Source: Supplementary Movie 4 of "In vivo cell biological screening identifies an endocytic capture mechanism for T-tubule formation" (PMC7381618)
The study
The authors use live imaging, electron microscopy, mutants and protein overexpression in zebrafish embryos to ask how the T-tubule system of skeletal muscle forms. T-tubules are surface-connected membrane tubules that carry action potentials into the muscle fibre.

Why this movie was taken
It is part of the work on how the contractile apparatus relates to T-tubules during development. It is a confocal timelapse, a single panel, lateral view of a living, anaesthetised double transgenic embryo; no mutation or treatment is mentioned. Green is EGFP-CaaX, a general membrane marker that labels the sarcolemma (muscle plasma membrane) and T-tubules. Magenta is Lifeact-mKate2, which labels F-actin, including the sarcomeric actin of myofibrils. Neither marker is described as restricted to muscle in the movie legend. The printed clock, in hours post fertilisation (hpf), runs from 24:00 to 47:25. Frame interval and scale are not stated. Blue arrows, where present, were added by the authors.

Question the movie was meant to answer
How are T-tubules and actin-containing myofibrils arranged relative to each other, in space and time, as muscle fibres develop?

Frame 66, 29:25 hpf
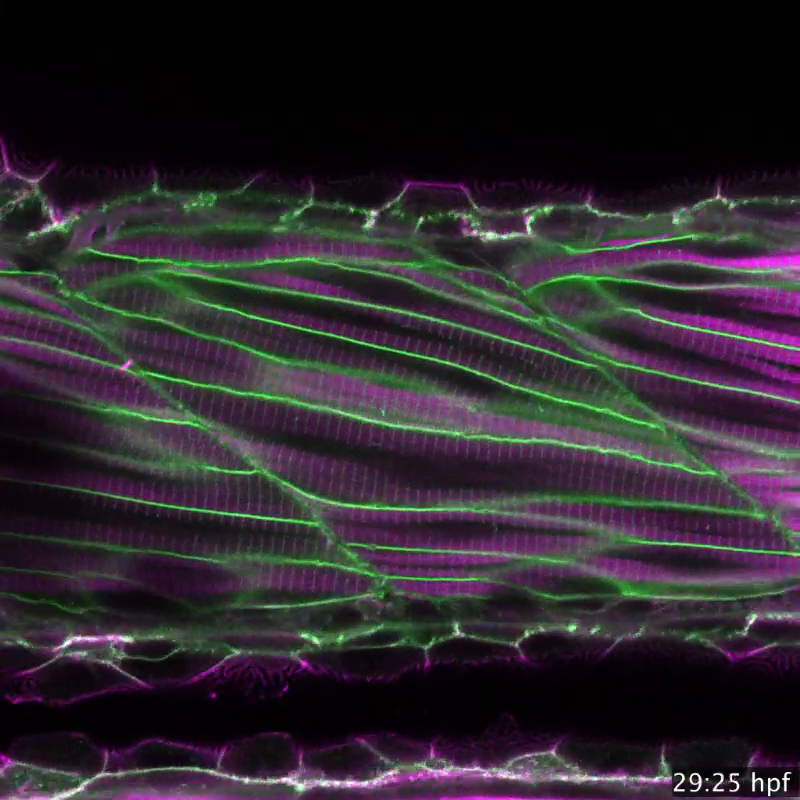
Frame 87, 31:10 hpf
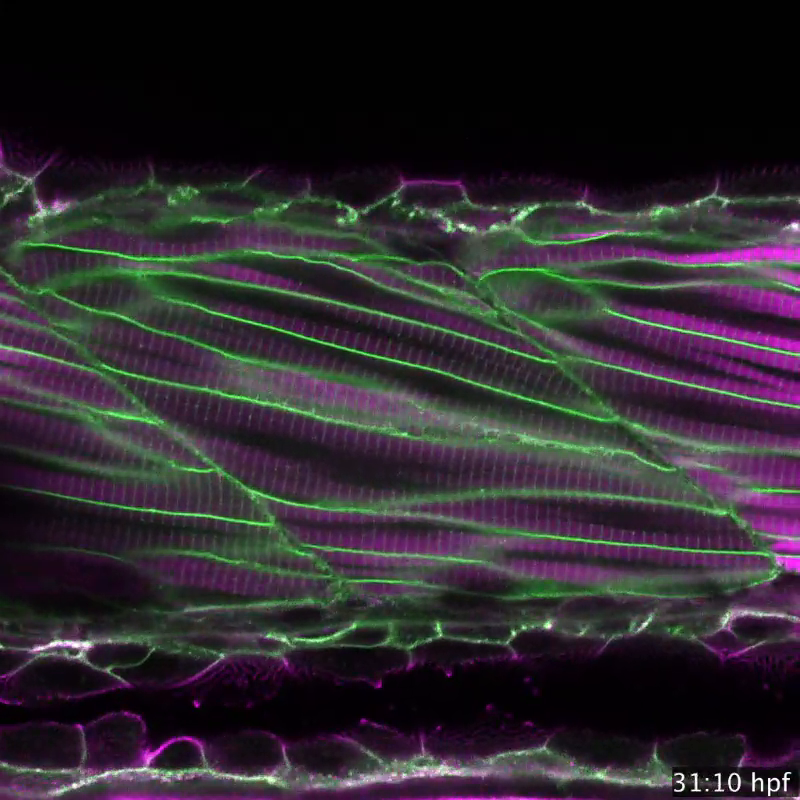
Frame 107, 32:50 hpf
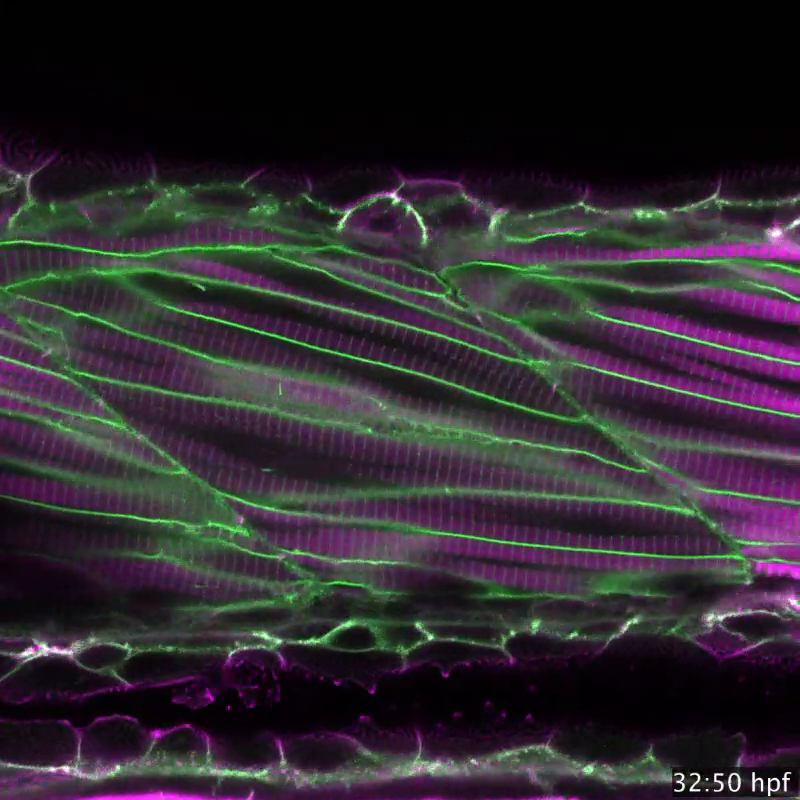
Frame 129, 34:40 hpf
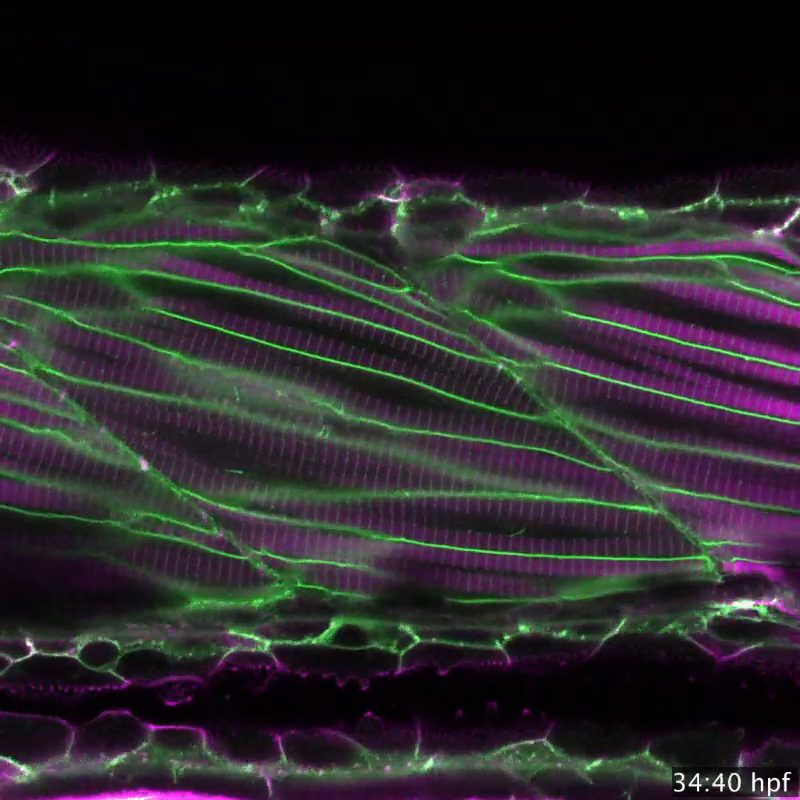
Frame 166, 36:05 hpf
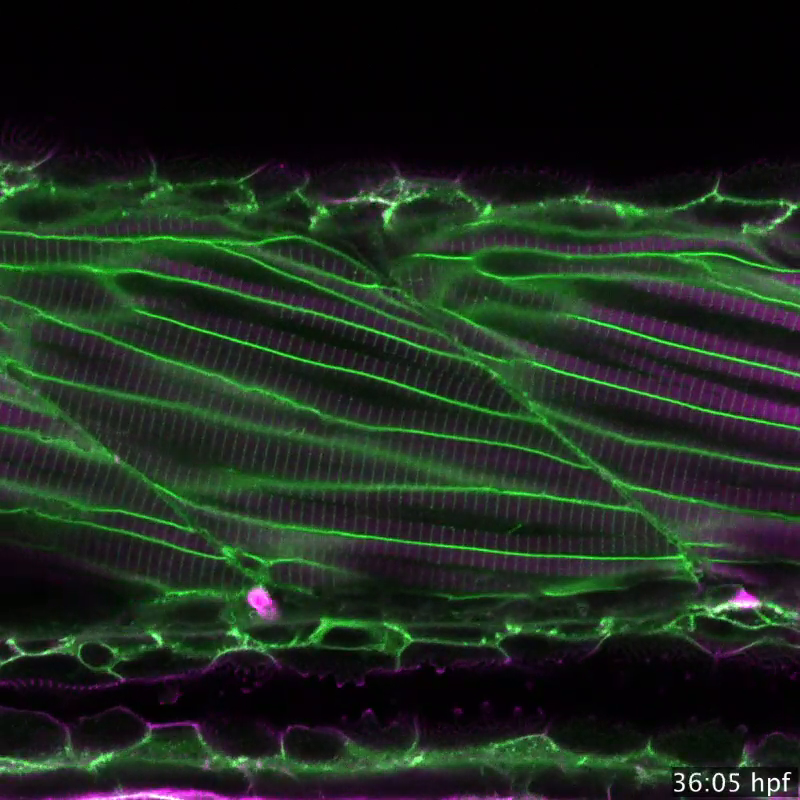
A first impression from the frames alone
Tubule segments cross thin, separate myofibril strands inside the fibre but not the slits between them. Seen: slender Lifeact strands lie inside the fibre, separated by lengthwise dark slits. Fine EGFP-CaaX lines at regular spacing cross the strands and are missing or undetectable in the slits. Strands and gaps can be seen from about 29:00 hpf, and lengthwise gaps remain at 47:25. Known: T-tubules are surface connected. Inference: in this plane the tubules on an inner strand look cut off from the sarcolemma by the slit. Either they reach the surface at another depth, bridges across the slit are too thin to detect, or tubule membrane is stabilised on a myofibril before a direct radial link forms. This is the strongest spatial evidence that each myofibril acts as a local scaffold for tubules. The slits also last many hours, so a core does not simply fill smoothly from the edge inward.

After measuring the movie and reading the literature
Muscle tubules follow actin strands, skip bare gaps
In five muscle fibres of one living zebrafish embryo, the regularly spaced membrane tubules that carry the electrical signal were seen on actin-rich contractile strands but not in the bare lengthwise gaps between them, as the source paper already shows and explains.

Two tests that the interpretation needs cannot be run here: a z-stack with tracer on the same strand, and a perturbation. What follows is therefore about where tubules are seen in one plane, not why.

Muscle fibres in this embryo contain actin-rich bands separated by lengthwise gaps, and the regular membrane tubules lie on the bands. I found gaps in 5 of 5 fibres measured, in 11 of 12 fibre-frames. Of 186 gap columns, one per tubule period, 185 had weaker tubule signal than both flanking bands. Signal exceeded twice the noise on both bands in 178, and in the gap in 17. These are repeated columns from five fibres of one animal, not independent samples. An artificial bridge of 3 grey levels, about a third of a typical band, was detected in 169 of 186 columns, but one of 1 grey level in only 76. So strong regular bridges are largely excluded in this plane; weak or irregular ones are not.

Some results go against the first reader's stronger wording. A fibre with a gap at frame 140 showed none at frame 302. In the arrowed fibre the gap remains to the end but narrows, from 13.8 of 51 pixels to 10.2 of 66, and becomes less dark; drift means these are not the same stretch. The 'inner' strand joins bands touching the sarcolemma at both ends. Alignment of tubules across the gap held in one fibre and failed in another.

The source paper reports the association and explains the gaps. The movie legend and arrows make the same point; Fig. 4 shows actin and tubules together. At 48 hpf, two Z-line markers show the same central gap as the tubules. The EM tracing shows separate myofibril lobes with tubules, divided by cytoplasm, and where cytoplasm intervenes, connecting tubules loop to the sarcolemma some distance away. Tracer fills tubules at 16, 24 and 48 hpf. These data are from other fibres, so connection of this strand remains inferred. Scaffolding rests on the titin mutant, and the authors allow that sarcoplasmic reticulum may mediate it.

No other movie carries Lifeact, so the joint pattern could not be repeated; the three other confocal movies show tubule combs ending at tubule-free cores by eye. Earlier work already places early zebrafish tubules at Z disks of new myofibrils. What remains new is only a count and a gap followed in time.

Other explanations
1. Segments truly disconnected from the surface until a radial link forms (about 4%). For: periodic signal above twice noise in only 17 of 186 slit columns. Against: injected bridges of 1 grey level were missed in 110 of 186, so weak links would escape; thin or looping links are not periodic; tracer entry and EM links. 2. Slits are nuclei or large organelles excluding both markers, with tubule pattern independent of actin (about 6%). For: EM and the SERCA images show nuclei or nucleus-like voids and mitochondria inside fibres. Against: the arrowed slits are thin, tapered and hours-long; titin loss abolishes transverse order. Organelles filling a gap also fit the favoured explanation. 3. Optical or display artefact: defocus, bleed-through, video chroma mixing (about 2%). For: red shows fine green-like lines and ringing by sarcolemmas. Against: Lifeact bands are much broader than tubules, and strands beside the slit act as positive control in 178 of 186 columns.

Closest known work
Nearest, opened: PMC7381618, the source paper. Same: tubules tied to myofibrils, gaps between bundles, and connectors across cytoplasm. Differs: no count of slit versus strand signal, no single slit followed in time; that is all that is left as new. PMC3904128 (opened, passages): zebrafish EM, tubules at the Z disk of newly formed myofibrils as finger-like invaginations; no two-colour live view. PMC3156648 (opened, passages): review; mouse embryonic tubules keep surface connection by short transverse segments while mostly longitudinal. PMC10873525, PMC12062141, PMC10713478: search hits only, not opened.

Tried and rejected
Phase register across the slit as a sign of hidden continuity: near zero in the arrowed fibre, about -110 degrees in the second; not claimed. Slit filling rate: not given because of drift. General persistence of slits: rejected, one fibre had none in view at frame 302. 'Cut off' in plane: only across the nearest slit, since the strand joins peripheral bands at its ends. 'No bridges': narrowed to no strong regular bridges after the injection test. Plain red-green correlation: set aside, dominated by sarcolemmas and arrows.

